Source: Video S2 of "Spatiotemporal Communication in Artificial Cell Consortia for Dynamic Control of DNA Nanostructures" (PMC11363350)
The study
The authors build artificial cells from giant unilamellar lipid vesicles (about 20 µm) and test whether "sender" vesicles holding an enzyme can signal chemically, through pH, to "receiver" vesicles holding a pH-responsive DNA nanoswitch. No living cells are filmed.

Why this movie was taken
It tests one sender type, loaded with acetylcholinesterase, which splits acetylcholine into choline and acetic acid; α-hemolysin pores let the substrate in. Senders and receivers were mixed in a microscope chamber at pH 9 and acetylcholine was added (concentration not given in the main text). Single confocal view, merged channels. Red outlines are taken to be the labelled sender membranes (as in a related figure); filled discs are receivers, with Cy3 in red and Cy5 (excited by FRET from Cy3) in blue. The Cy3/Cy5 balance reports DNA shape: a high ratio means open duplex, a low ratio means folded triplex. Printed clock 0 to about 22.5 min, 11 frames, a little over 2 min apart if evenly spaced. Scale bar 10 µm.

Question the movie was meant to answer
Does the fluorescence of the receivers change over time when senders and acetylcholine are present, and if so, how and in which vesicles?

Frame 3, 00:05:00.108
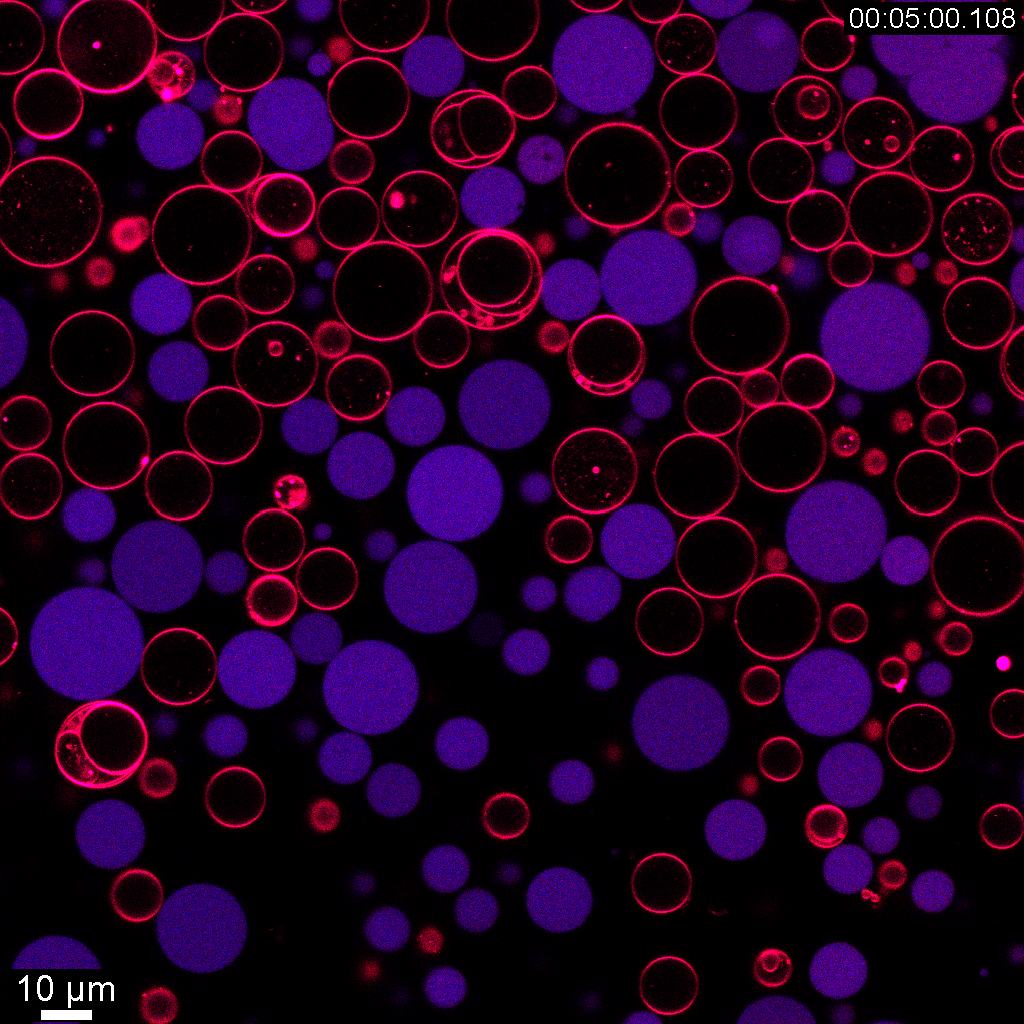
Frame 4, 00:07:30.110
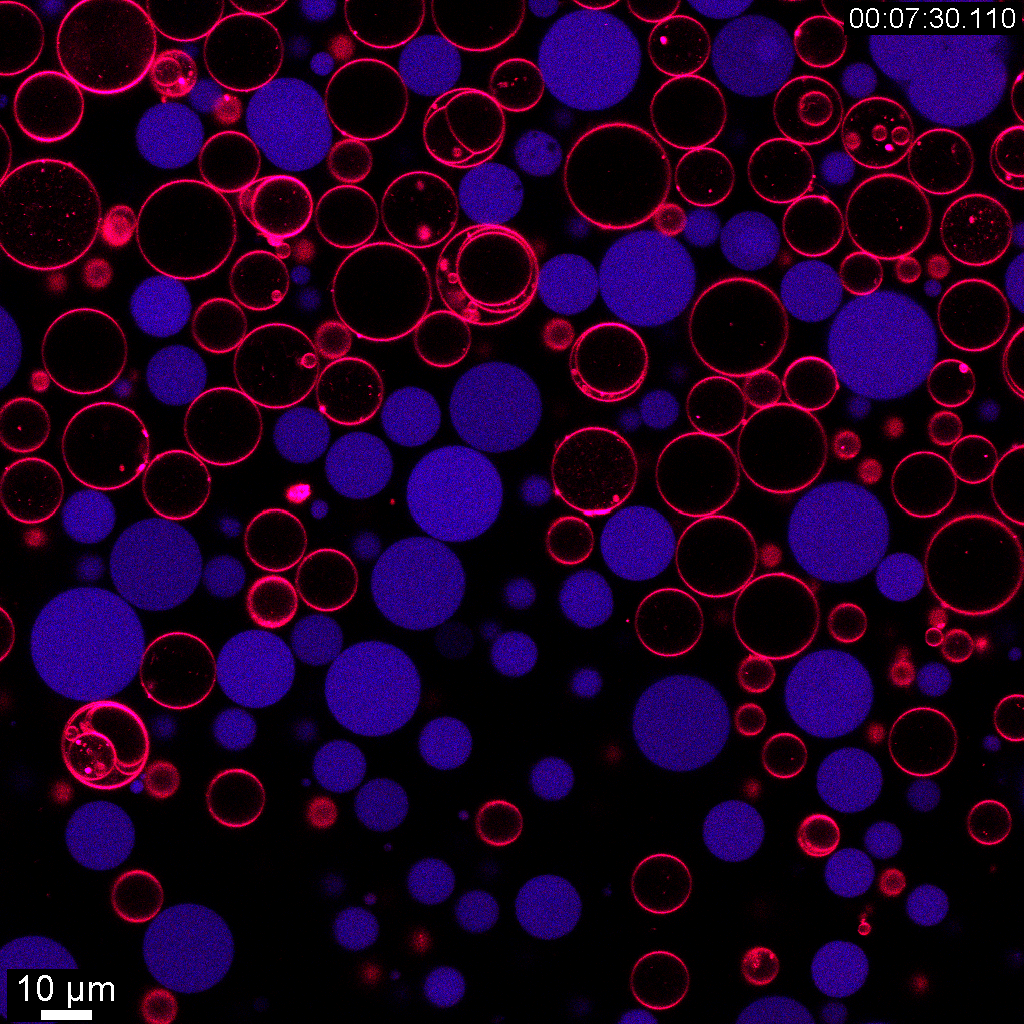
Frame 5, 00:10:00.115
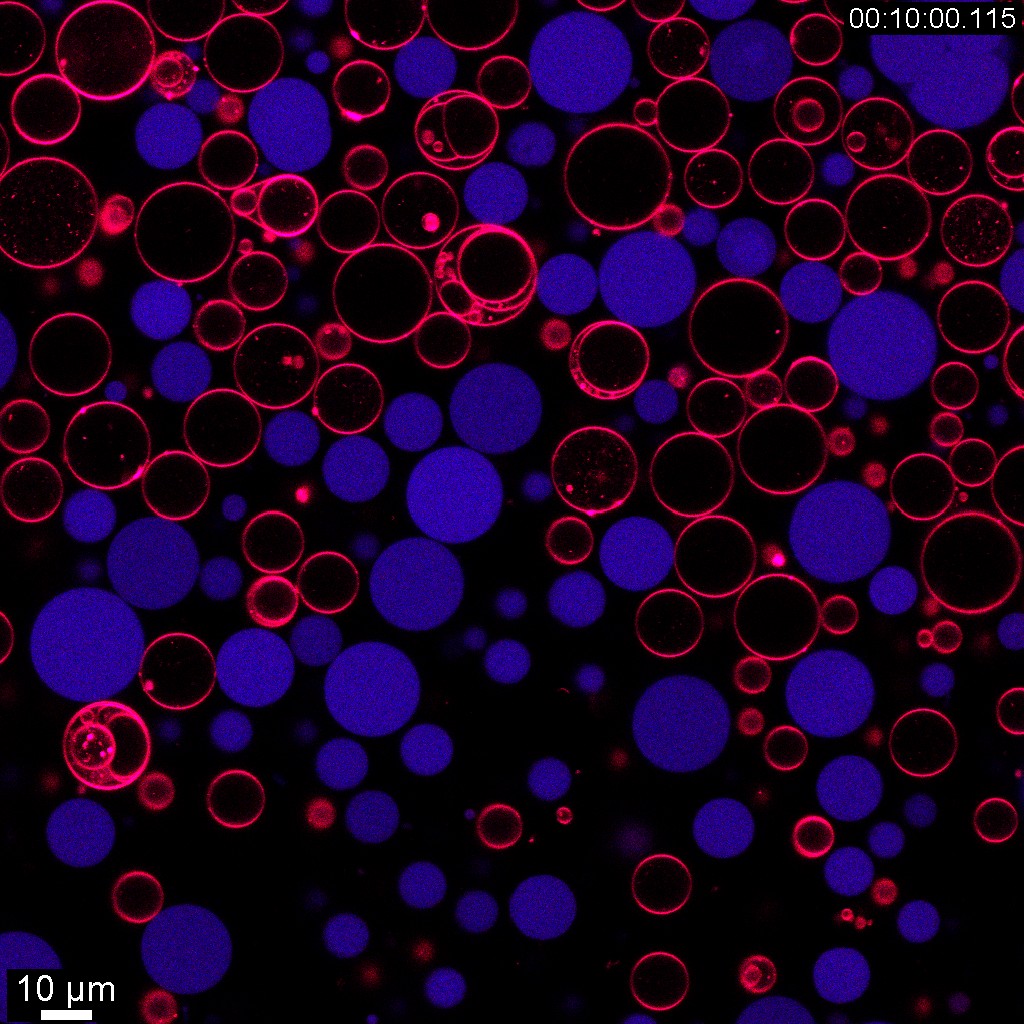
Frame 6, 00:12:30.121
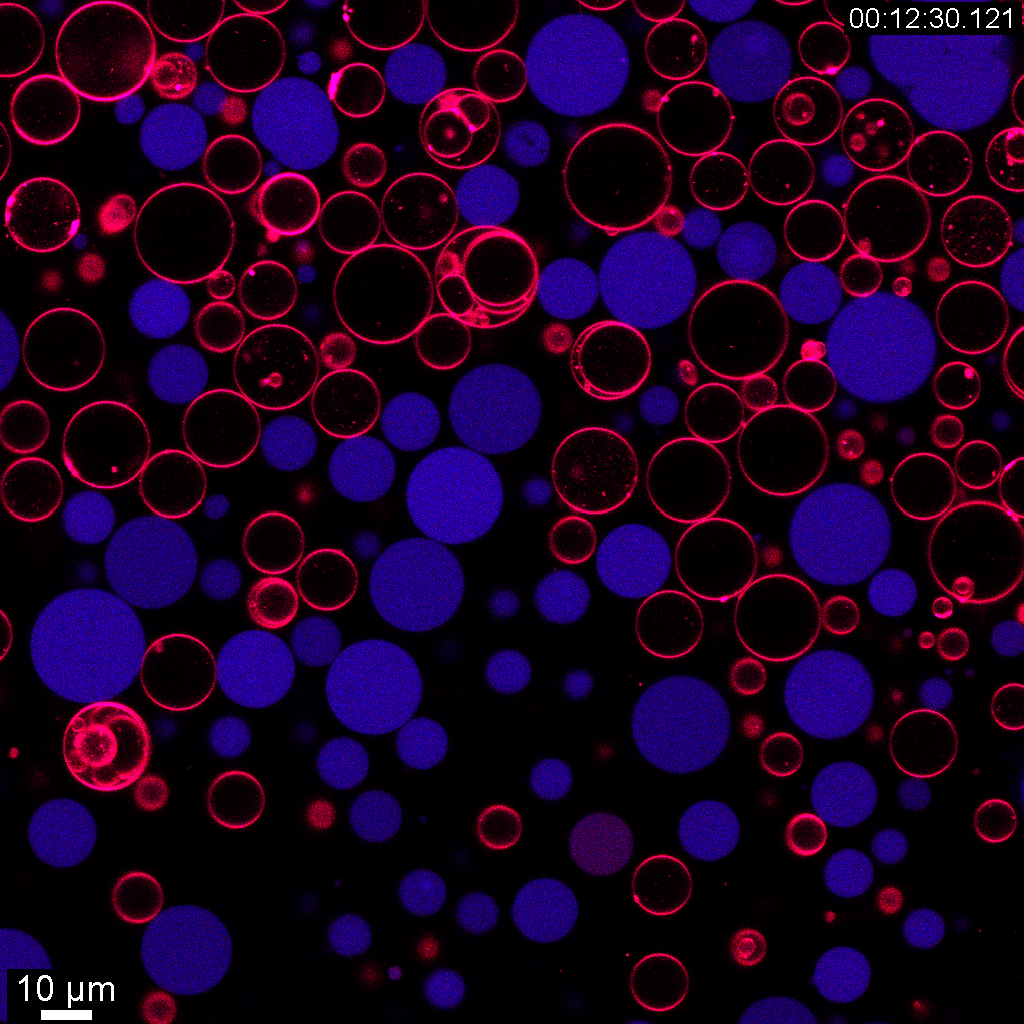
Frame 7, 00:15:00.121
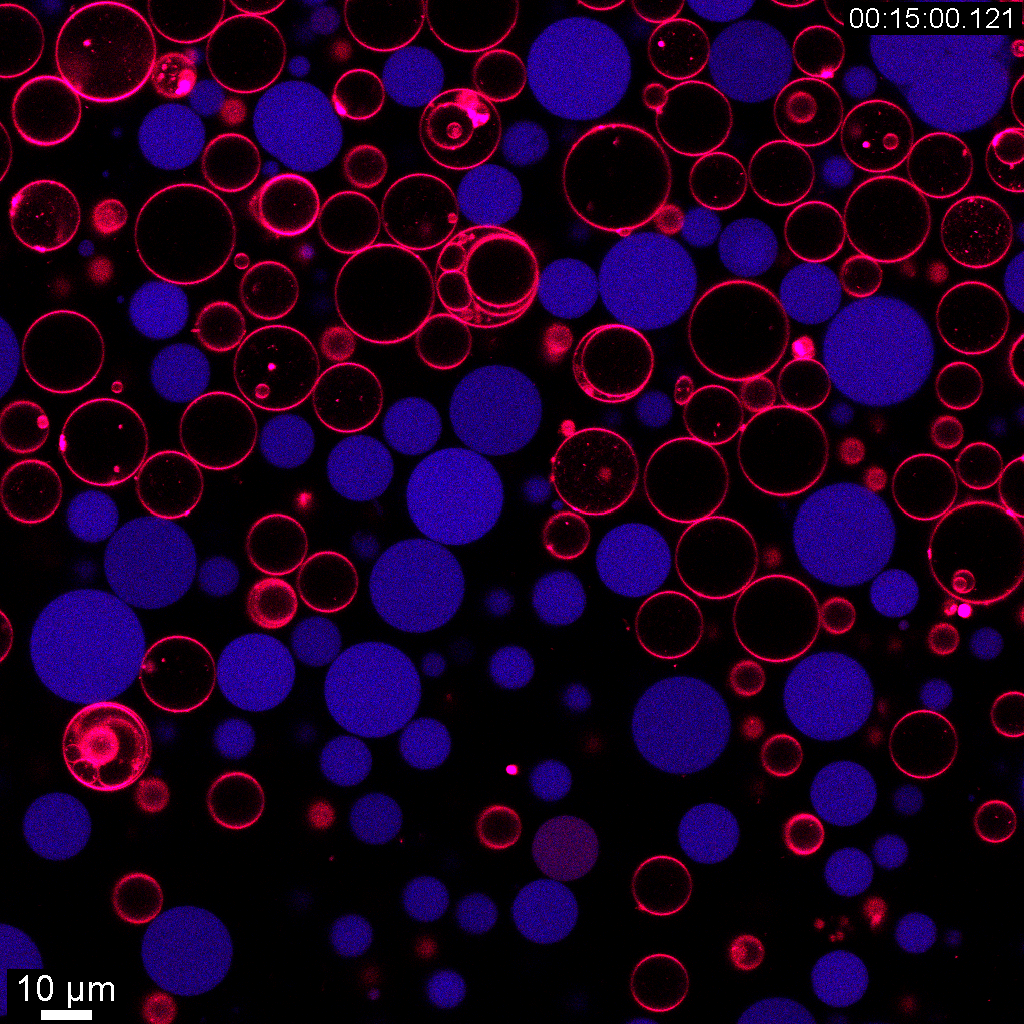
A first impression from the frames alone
Senders apparently shrink and gather bright membrane patches, while receivers in the same medium keep their size. Frames: at least five senders give way, between the same neighbours, to vesicles typically a fifth to a third narrower with thick bright patches; one crumples and then becomes a compact clump. Most cases appear at 10 min or later, after most receiver switching. Tracked receivers change diameter by about 1%. Knowledge: the senders have α-hemolysin pores and are the site where acetylcholine becomes two products, whereas the receivers are described without pores. Inference: volume loss with surplus bilayer folding into patches could follow osmotic imbalance or solute loss through pores, rupture and resealing, or acid acting on sender lipids or enzyme. The contrast with receivers points to something particular to senders. A cost of signalling for the sender would be new relative to the background. Frames 2.5 min apart cannot exclude replacement by another vesicle.

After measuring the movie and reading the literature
A few sender vesicles abruptly shrink
In one movie, four of 66 tracked enzyme-carrying lipid vesicles (plus two weaker cases) abruptly shrank in place and gathered bright membrane patches, but another movie of the same kind of vesicle with the same fuel showed none in 59, so the shrinkage cannot be called a cost of signalling.

The tests that would show why these vesicles shrink are missing: no published time-lapse omits acetylcholine, enzyme or pores, and the one comparable movie does not repeat the effect. What follows is an observation, not a demonstrated cost of signalling.

The shrinkage itself is real. Four of 66 tracked senders shrink abruptly in place, with two weaker cases. Radii fall from 54 to 36 pixels, 40 to 27, 43 to 34 and 42 to 29. The vesicles become round again and bear bright membrane patches. Positions, neighbours and persistent internal speckles make replacement by passing vesicles unlikely, though frames 2.5 minutes apart cannot strictly exclude it.

The focal plane rises during the movie: large outlines grow and small ones shrink among senders and receivers alike. Smooth shrinkage of small vesicles, and part of the reported clump, is therefore optical. The clear events survive correction, retaining about 0.17-0.5 of their volume.

The contrast with receivers is weak. The Methods add alpha-hemolysin to the mixed chamber, so receivers were exposed to pores as well. None of 43 tracked receivers convincingly collapses, but the difference from senders is not significant (p=0.08, or 0.15 for large vesicles), and a few of the smallest receivers pass the same automatic filter. In Video S3, with the same sender type, pore protein and acetylcholine, none of 59 senders collapses; urea and urease-senders make it an imperfect control. Most events come after the receivers have switched. Fuel and products change a roughly 520 mOsm solution by a few per cent, too little to remove half or more of a vesicle's volume.

Partial bursting is my best explanation (about 50%): a hole opens, contents escape, and the membrane reseals with surplus bilayer in patches. This has not been seen directly. The interior speckles do not settle whether contents were lost or kept: they became denser in one shrunken vesicle, not clearly in another, and varied as much in an unshrunken control. Slower leakage with membrane aggregation is the main alternative. The trigger could be pore protein and tension, light damage, acid or preparation quality.

Partial bursting to a smaller vesicle is known after poration (PMC8188222), and melittin produces similar shrinkage with bright particles (PMC3705284). The paper's text and Fig S18 report receiver colour only. What remains new is a small, unrepeated occurrence in one sender preparation, useful mainly as a caution. A fuel-free control at seconds resolution, with a dye in the sender interior, would decide the matter.

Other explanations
(1) 'Phased shrinkage': membrane pulled into aggregates while solutes leave through alpha-hemolysin or other pores; about 30%. For: patches, pores in the medium, continued decline at left edge (36 -> 32 px). Against: most change falls in one interval; part of the tail is focal rise. 
(2) Trigger = sender enzyme or acid; about 10%. For: no convincing event in 43 tracked receivers. Against: 6/66 v 0/43 p=0.08, large only 5/44 v 0/24 p=0.15; with the 4 clear cases alone about p=0.15 (hand calculation). The p=0.03 comparison uses untracked disc counts and should not carry weight. Events follow most switching. S3 shows 0/59: p=0.03 with all six, about 0.12 with the four clear, 0.31 for large vesicles. 
(3) Trigger = light damage to the red membrane label; about 15-20%. For: receivers have no such membrane label; late events. Against: 10 exposures only; S3 senders also have a red membrane and did not do it. 
(4) Replacement by another vesicle: under 5% for the clear cases; not strictly excluded at 2.5 min spacing. 
(5) Focus drift alone: rejected for the four clear cases, possible contributor in the two weaker ones. 
(6) Osmotic effect of fuel: about 2%; bulk evaporation should act on all vesicles.
Percentages for (2) and (3) concern the trigger and overlap with the mechanism classes.

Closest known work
Nearest opened: PMC8188222 (passages): charged vesicles porated by electric pulses partly burst and close back to a smaller vesicle with surplus membrane as tubules. Same outcome; trigger, lipid charge and tubules rather than patches differ. PMC3705284 (passages): melittin 'phased shrinkage', bright particles on the surface and rapid shrinkage; different agent, seen with PG-containing membranes. PMC11481189 (passages): light-oxidised DOPC vesicles, transient pores, bright lipid accumulation, escape of one internal aggregate; added photosensitiser, absent here. PMC12326166 (passages): droplet-transfer DOPC/cholesterol vesicles lose median diameter on storage. PMC10859933, PMC7125153, PMC11544697: seen only in search listings. What is left as new: only the occurrence in an acetylcholinesterase sender consortium, 4 (up to 6) of 66 senders in one movie.

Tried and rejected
Focus drift as sole cause: rejected for the clear cases. Replacement (position, neighbours, speckles): unlikely. Speckle concentration as proof of content retention: inconclusive, control scatter is as large. Integrated rim brightness: single saturated plane, uninformative. Receiver search, 43 tracks: no receiver starting above 20 px fell below 0.92 in a step; three or so of the smallest (16-18 px) reached 0.85-0.86, passing the sender filter, but decline gradually or fluctuate as expected from the rising plane and segmentation, so I did not count them. Repeat in S3: none; S1: tracking inadequate. Literature search for enzyme-driven sender rupture: no match in the listings.

